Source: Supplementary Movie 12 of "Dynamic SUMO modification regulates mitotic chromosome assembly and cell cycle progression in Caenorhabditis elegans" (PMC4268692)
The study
The authors use the first division of the C. elegans embryo to test how attaching the small protein SUMO to other proteins, and removing it, matters for mitosis. They deplete SUMO pathway components by RNAi and film fluorescently tagged proteins live.

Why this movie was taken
It is the wild-type reference for a companion movie of embryos depleted of the SUMO protease ULP-4. The embryo expresses GFP-AIR-2 (AIR-2 is the worm Aurora B kinase) and mCherry-H2B (a histone, marking chromatin). Three panels lie side by side in the top strip: left, GFP-AIR-2; middle, mCherry-H2B; right, merge (green AIR-2, red H2B). The grey bar and black area below carry no image. The caption says images were taken every 10 s; no clock or scale bar is visible in the two frames checked, and the scale is not stated.

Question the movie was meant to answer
Where is AIR-2 relative to the chromatin over time in an untreated embryo, and does its distribution change?

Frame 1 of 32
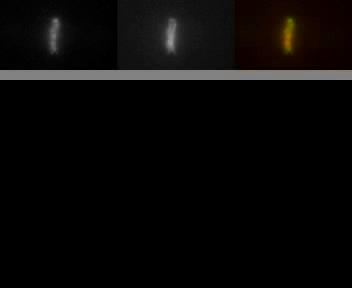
The one-cell C. elegans embryo is in metaphase or at the very brink of anaphase, with its chromosomes gathered by the spindle into a single narrow plate that mCherry-H2B marks as one compact bar. The spindle itself is unlabelled; its poles should lie on either side of the plate. Worm chromosomes are holocentric, so each sister chromatid builds a kinetochore along its whole length, facing one pole. From other work, AIR-2 acts within the chromosomal passenger complex, with INCENP (ICP-1), survivin (BIR-1) and borealin (CSC-1), and concentrates between sisters, where it helps correct faulty microtubule attachments. At anaphase the complex normally leaves chromatin for the central spindle, where it supports midzone assembly and cytokinesis. The study asks whether SUMO attachment and its removal by ULP-4 matter for this kinase's behaviour; this untreated embryo sets the normal course.

Here GFP-AIR-2 coincides with the H2B plate along its length, somewhat unevenly, with little signal elsewhere, so nearly all the detectable kinase is on the chromosomes. The overlap cannot show reliably whether it sits between sisters, which are barely resolved. The plate forks at one end in both channels, and H2B is also faintly double over part of the plate away from the fork. Splayed chromosome ends could explain the fork alone, but the two signs together suggest that sisters may be starting to part.

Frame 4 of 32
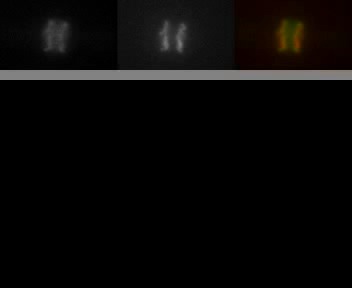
The embryo has entered anaphase: the sister chromatids have come apart all along the plate, already as two lines by the first new frame, leaving two roughly parallel H2B sets that draw steadily apart over about 30 s. Separase has presumably cut the cohesin holding sisters together after APC/C activation. In one-cell worm embryos, cortical pulling on the spindle poles contributes to the later separation, though the poles are unlabelled here.

AIR-2 no longer matches the chromatin. The kinase still overlaps both sets, but it fills the gap between them almost as brightly, although H2B there has fallen to well under half its level on the sets. Part of the kinase is therefore leaving chromosomes for the forming central spindle. In other systems, falling Cdk1 activity permits this transfer. The peak AIR-2 signal drops by about two fifths, but its summed signal does not fall clearly, so the kinase is mainly spreading over a larger area rather than being lost or bleached. Whether SUMO removal drives the move cannot be judged from this embryo alone.

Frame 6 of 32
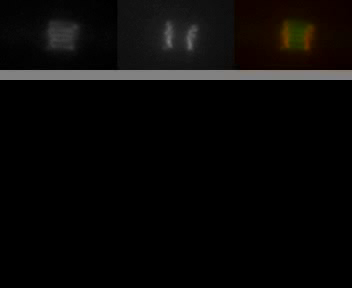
AIR-2 is now moving onto what are probably the microtubule bundles of the central spindle as anaphase continues. Over these 20 s the two H2B sets draw apart by nearly half their earlier spacing, at a fairly even pace, and the kinase fills the widening gap from one set to the other. By the end its signal has resolved into faint stripes running along the spindle axis, as expected if it coats bundles linking the two sets, although microtubules are unlabelled and the stripes are near the resolution limit.

The chromosome-associated edges, brighter than the gap at the start, now barely stand out, so the balance is shifting away from chromatin. Some AIR-2 still overlaps H2B, including a spot at one chromosome end, so release looks incomplete. The kinase has not yet narrowed to a midzone band. In other work, the kinesin ZEN-4/MKLP1 and the bundling protein SPD-1/PRC1 help organise this overlap region; that focusing has probably only begun.

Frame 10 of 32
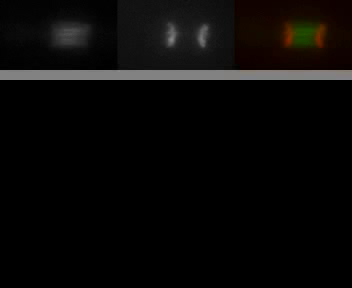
AIR-2 is gathering on the central spindle, and its transfer off the chromosomes is well under way but incomplete. At the start of this interval the kinase was about as strong over the H2B sets as midway between them; by the end it is about 60% as strong, and some of that may be blur from the midzone. AIR-2 between the sets runs in axial stripes that have brightened by about a fifth in the middle. Bleaching or thinning out would dim the midzone, so this gain suggests AIR-2 is being concentrated on the bundles, probably on overlapping antiparallel microtubules. The bright region still spans the whole gap and has not narrowed to a midzone band.

Over these 40 s the spacing between H2B sets grows by about 40%, slightly more slowly in the second half. The whole assembly also shifts along its axis late on, either spindle movement within the cell or drift of the embryo. Each chromatin set has become shorter and bowed, its ends swept poleward, as expected when holocentric chromosomes are drawn along their length toward one pole. The AIR-2-coated region narrows with them by about a fifth, so the bundles are probably drawing together too.

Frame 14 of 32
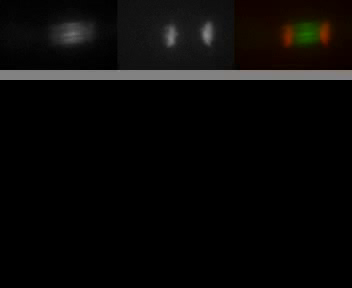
The central spindle is concentrating AIR-2 toward its middle while cortical forces still act on the spindle. The kinase is brightest on a few axial stripes midway between the H2B sets and falls to about 40% of that level over the chromatin. The bright part of the stripes shortens by about a fifth while the gap around them widens, and the middle brightens by a similar amount. That gradient fits passenger complex enrichment on overlapping antiparallel microtubules, through transport or selective binding, though the overlaps are unlabelled and the signal is not yet a tight band.

The spindle also rocks. One H2B set swings sideways and back past its starting line, with most of this within about 30 s, turning the axis through roughly 16°, while its partner moves much less. The AIR-2 stripes tilt with them, so the central spindle links the two sets mechanically. In one-cell worm embryos, pulling by the cortical dynein complex, enriched at the posterior, rocks the spindle, so the swinging set is probably posterior. Separation grows about 17%, mostly in the first 20 s. The sets lose some of their bow, perhaps through compaction or tilt.

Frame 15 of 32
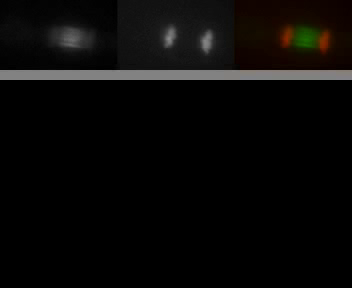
The spindle is still rocking, and over these 10 s it turns largely as one connected unit, through about 12°. One H2B set swings sideways by roughly two fifths of its own length while its partner stays nearly in place. Both sets lean, staying roughly square to the new axis, and the AIR-2 stripes reverse their slight tilt to follow. This agrees with the mechanical coupling through the central spindle proposed earlier. Unequal cortical dynein pulling on the pole behind the swinging set is the likely cause, though neither pole nor cortex is labelled.

Elongation, in contrast, is slow: the sets end only about 2% farther apart, so sideways force persists with little net separation. AIR-2 remains concentrated midway between the sets and weaker on chromatin. A stripe along one side of the central spindle now stands out more, perhaps because turning brought a bundle into focus rather than because it gained kinase.

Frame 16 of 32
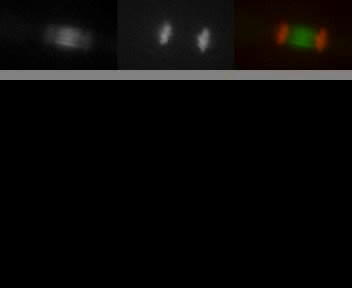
The spindle midzone and both chromosome sets now move together, while the spindle continues to lengthen slowly. Over these 10 s the two H2B sets shift along the spindle axis in the same direction by about a tenth of their separation, and the spacing between them grows by nearly 4%. Both also move sideways to the same side, one about half as far again as the other, so the axis tilts only about a degree more in the direction it had already begun to turn. AIR-2 travels with them, consistent with a mechanically continuous central spindle. An imbalance of cortical pulling could displace the whole spindle this way, but with no cell outline visible, drift of the embryo could account for the shared shift.

AIR-2 stays between the sets, richest in the middle and weaker on chromatin. Its inner stripes blur while the one along the side persists, probably a change in focus rather than bundle loss. No tight midzone band has formed yet.

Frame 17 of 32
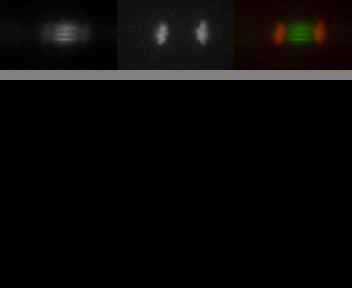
The spindle has rocked back: within 10 s one H2B set swings sideways by nearly a fifth of the inter-set spacing while its partner hardly moves sideways, cancelling the tilt of about 10° seen before. This fits alternating, unequal cortical pulling on the pole behind the swinging set, probably the posterior one. Drift of the whole embryo cannot produce such a one-sided swing, although it could still explain the small shift both sets share along the axis. Their spacing grows by only a few percent, so rocking continues with little elongation.

The AIR-2-coated bundles turn with the chromosomes and again lie parallel to the axis. Several separate stripes are distinct again, supporting the idea that the earlier blur was focus or motion rather than bundle loss. AIR-2 is brightest over roughly the middle half of the gap, with faint flanks reaching the chromatin. The kinase may be gathering further onto the presumed microtubule overlaps, but sharper focus could exaggerate this.

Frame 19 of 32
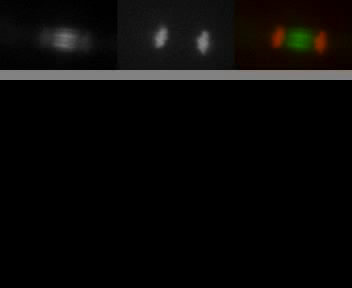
The spindle is still rocking, now in two steps. In the first 10 s both H2B sets and the AIR-2 midzone move sideways together by about a tenth of the inter-set spacing, which could be whole-spindle displacement or embryo drift. In the next 10 s one set swings on by a further seventh or so of the spacing while its partner barely moves, turning the axis through about 9°. That one-sided swing again points to unequal cortical pulling, presumably dynein-driven, on the pole behind it. The midzone moves about half as far as the swinging set and its stripes tilt with the axis, so the central spindle still behaves as a connecting rod. Separation grows about 6%.

AIR-2 stays on the middle of the central spindle, with faint flanks toward the chromatin. Its stripes lose contrast, probably through focus, yet the middle stays slightly brighter than before and the bright region is no longer, so the gathering suggested at frame 17 is held even when the stripes blur. Because the gap widens around it, this region now covers only a little over half the distance between the sets. There is still no tight band.

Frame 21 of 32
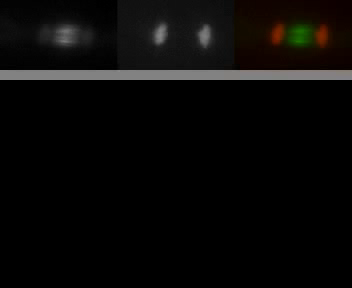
The spindle completes another rock while AIR-2 stays put on its middle. In the first 10 s both H2B sets shift sideways together with the tilt nearly unchanged, so embryo drift could explain that step. In the next 10 s the set that swung before returns by about a tenth of the inter-set spacing while its partner barely moves, reducing the tilt from roughly 7–8° to 2–3°. That reversal supports alternating, unequal cortical pulling on the pole behind this set. Separation grows by only about 4–5%, so elongation remains slow.

AIR-2's stripes sharpen, then partly blur again as the axis swings back, which fits bundles moving through focus rather than losing kinase. The bright region does not clearly shorten, so no tight midzone band has formed. The faint flanks reach and overlap the H2B sets, suggesting a little AIR-2 remains on or around chromatin, though channel bleed-through could contribute. The chromatin stays compact, with no visible decondensation.

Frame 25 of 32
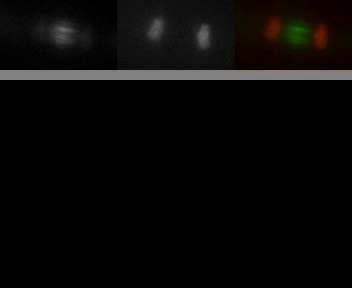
The spindle swings again, this time turning around its middle instead of pivoting about one nearly still end. After almost levelling in the first 10 s, the axis tilts to about 9° over the next 20 s as the H2B sets move sideways in opposite directions, first mainly one and then mainly the other. Embryo drift alone cannot produce such opposed motion. Cortical pulling probably now displaces both poles, so the one-sided pattern I stressed earlier no longer holds. The tilt then persists while separation continues slowly, gaining roughly 8% over 40 s.

The AIR-2-coated bundles slant with the axis, still mechanically linking the two sets. By the end one stripe stands out and the others soften, probably because the turn changed which bundles are in focus. AIR-2 stays richest in the middle, without a clear tight band.

The chromatin begins to change. Over the first 30 s, while images are still sharp, both H2B sets become about a tenth thicker along the spindle axis with no loss of total signal, possibly the first loosening of compacted chromosomes as mitosis ends. In the last frame one set dims and blurs abruptly, which is better explained by defocus than by chromatin change or bleaching.

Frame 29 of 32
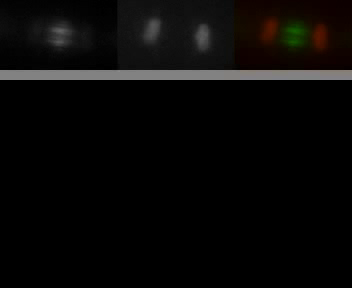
The spindle keeps rocking and lengthens only slowly while its chromatin swells. Over about 20 s the axis loses roughly half its tilt, falling from about 9° to 4–5°, then tilts again to about 8°. The same H2B set makes most of both moves, swinging one way and then back, while its partner shifts less. That fits cortical pulling acting more strongly on the pole behind this set. Separation grows only about 5–6%, most of it in the first half.

Both H2B sets enlarge, each covering about a fifth more area at the end than at the start, without losing total signal. One frame midway is clearly out of focus, but the enlargement is also present in the sharper frames around it, in both sets. Early chromosome decondensation, as expected on exit from mitosis, is therefore the likelier explanation.

AIR-2 remains on roughly the middle two fifths of the central spindle, with faint flanks toward chromatin at about a quarter of the midzone level. Its stripes end separate and slightly crisper, but their contrast has repeatedly changed with focus and the bright region has hardly shortened. The bundles still span nearly the width of the chromatin sets. The cell surface is not visible, so this shows only that a furrow has not squeezed them, not that none has formed.

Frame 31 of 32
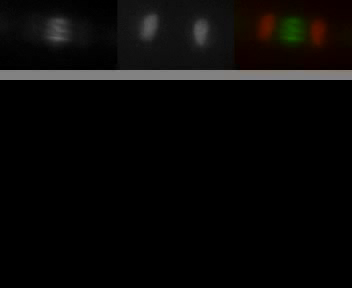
The chromosomes and central spindle move almost as one body, with only weak rocking. Over 20 s both H2B sets and the AIR-2 midzone shift sideways together by 7–9% of the inter-set spacing, spread over both intervals, one set leading and the other catching up. The tilt accordingly rises to about 9° and then eases to 6–7°. Separation gains about 2%, so elongation is now very slow. Unlike the earlier opposed swings, this shared shift could be embryo drift as easily as cortical pulling.

AIR-2 stays on the middle of the presumed microtubule bundles and continues to fade near chromatin, to about a fifth of the midzone level. Its stripes rearrange, leaving one edge bundle prominent while the inner ones blur, probably a focus effect. They do not shorten further. The kinase has thus moved from chromosomes to central spindle, but neither a tight midzone band nor squeezing by a furrow is visible yet. Both chromatin sets go on enlarging, by a further 7% or so with their total H2B unchanged, which continues the loosening seen before.

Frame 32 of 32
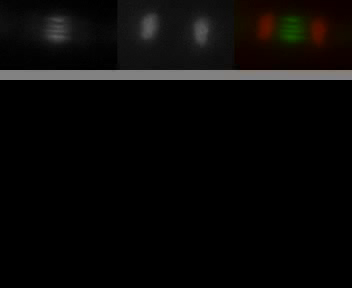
The late spindle is nearly still in this last interval. Both H2B sets and the midzone drift only slightly, the tilt eases by about a degree and separation gains at most 2%, so rocking and elongation remain weak. AIR-2 resolves again into four separate stripes, presumably distinct microtubule bundles. The inner ones reappear within one frame, which supports focus rather than lost kinase as the reason they blurred.

The movie shows AIR-2 moving from the metaphase chromosomes, through the widening gap, to the middle of the central spindle, with the level over chromatin down to about a fifth of the midzone. Its final pattern is a row of short stripes, not one compact band. The H2B sets end about 70% larger than when the stripes first held the midzone at frame 21, with their total signal preserved, so the chromosomes are probably decondensing. What SUMO removal contributes requires the ULP-4-depleted embryo.

Timing needs caution. At 10 s per frame, about five minutes have passed and each full rock takes about 45 s, whereas untreated one-cell embryos rock about every 18 s (PMC13277819). The displayed frames may therefore be only 4–5 s apart, making my durations provisional. The unsqueezed bundles do not bear on this: the cell surface is out of view, and in another untreated embryo of this study short, separate AIR-2 stripes coexist with an ingressing furrow.

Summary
During mitosis, Aurora B kinase (AIR-2) works first on chromosomes, where in other work it helps correct microtubule attachments, and then on the central spindle, where it supports midzone assembly and cytokinesis. At 0 s (frame 1) the embryo is in metaphase, or about to leave it, and AIR-2 lies along the H2B plate. By 30 s the sisters have parted and the kinase spans the gap between them. From 50 to 90 s (frames 6–10) it resolves onto axial stripes, probably microtubule bundles, and its level over chromatin falls to about 60% of the midzone. By 130–160 s (frames 14–17) it is richest midway between the sets, at about two and a half times the level over chromatin. The spindle rocks from frame 11 on, as expected from cortical pulling, while separation slows steadily without quite stopping. From about frame 22 both H2B sets swell, probably decondensing. At 310 s AIR-2 forms four short stripes with little on chromatin. Times assume 10 s per frame. One rock then takes about 45 s, against about 18 s in untreated embryos elsewhere (PMC13277819), so the real interval may be nearer 4–5 s, and the order is firmer than the durations. The cell surface is not visible, so the movie cannot show whether a furrow has formed.

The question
AIR-2 clearly changes place. It coincides with the metaphase chromosomes (frame 1), overlaps both sister sets and the gap at early anaphase (frame 4), declines on chromatin as it spreads along the central spindle (frames 6–10), and then holds the spindle middle (frames 14–32). The merge shows this best: overlap in frame 1, and in frame 17 kinase between two chromatin sets. The movie answers the localisation question clearly for one untreated embryo, up to late anaphase. Transfer is gradual: the level over chromatin falls from equal to the gap at frame 4 to about a fifth of the midzone at frame 32, and was still falling late on. Bleed-through cannot explain that fall, because H2B hardly changes in total, but the last faint signal could be residual kinase, blur or bleed-through. Exact placement between sisters and later cytokinesis are not shown. This embryo says nothing alone about SUMO or ULP-4. In the companion ULP-4-depleted embryo, AIR-2 stays bright on both chromosome sets with thin fibres between them, a clear contrast, although that movie's separation runs much faster per frame, so the two should be matched by stage and not by frame number.

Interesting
First, the bright AIR-2 region shortens by about 30% between frames 10 and 17 and then holds nearly the same length to frame 32, while the chromosome sets move a further 30% apart. It therefore drops from about 60% to about 40% of the gap. Other work finds that antiparallel microtubule overlap in this spindle midzone keeps a constant length through anaphase, independent of cortical pulling and set by the kinesin KLP-19 (PMC10634869). AIR-2 may be settling onto that overlap. Fairly sure of the lengths, moderately sure of the cause; test by imaging AIR-2 with tubulin, with and without KLP-19.

Second, the midzone tilts with the chromosomes during rocking, suggesting a continuous mechanical link, in line with the central spindle bearing tension from cortical pulling (PMC4557309). Fairly sure of the coupling, less of its cause. Cut the central spindle by laser, or deplete GPR-1/2 to weaken cortical pulling, while tracking the poles.

Third, the H2B sets grow by about 70% in area from frame 21 to 32 and thicken along the spindle axis, while their peak signal falls and their total does not. Both sets do this progressively, through sharp and blurred frames, and a similar swelling occurs in the study's untreated embryo with tagged H2B and spindle poles. Decondensation while AIR-2 still holds the midzone is therefore likely, though tilt and focus contribute to single frames. Test with z-stacks and a nuclear envelope marker.

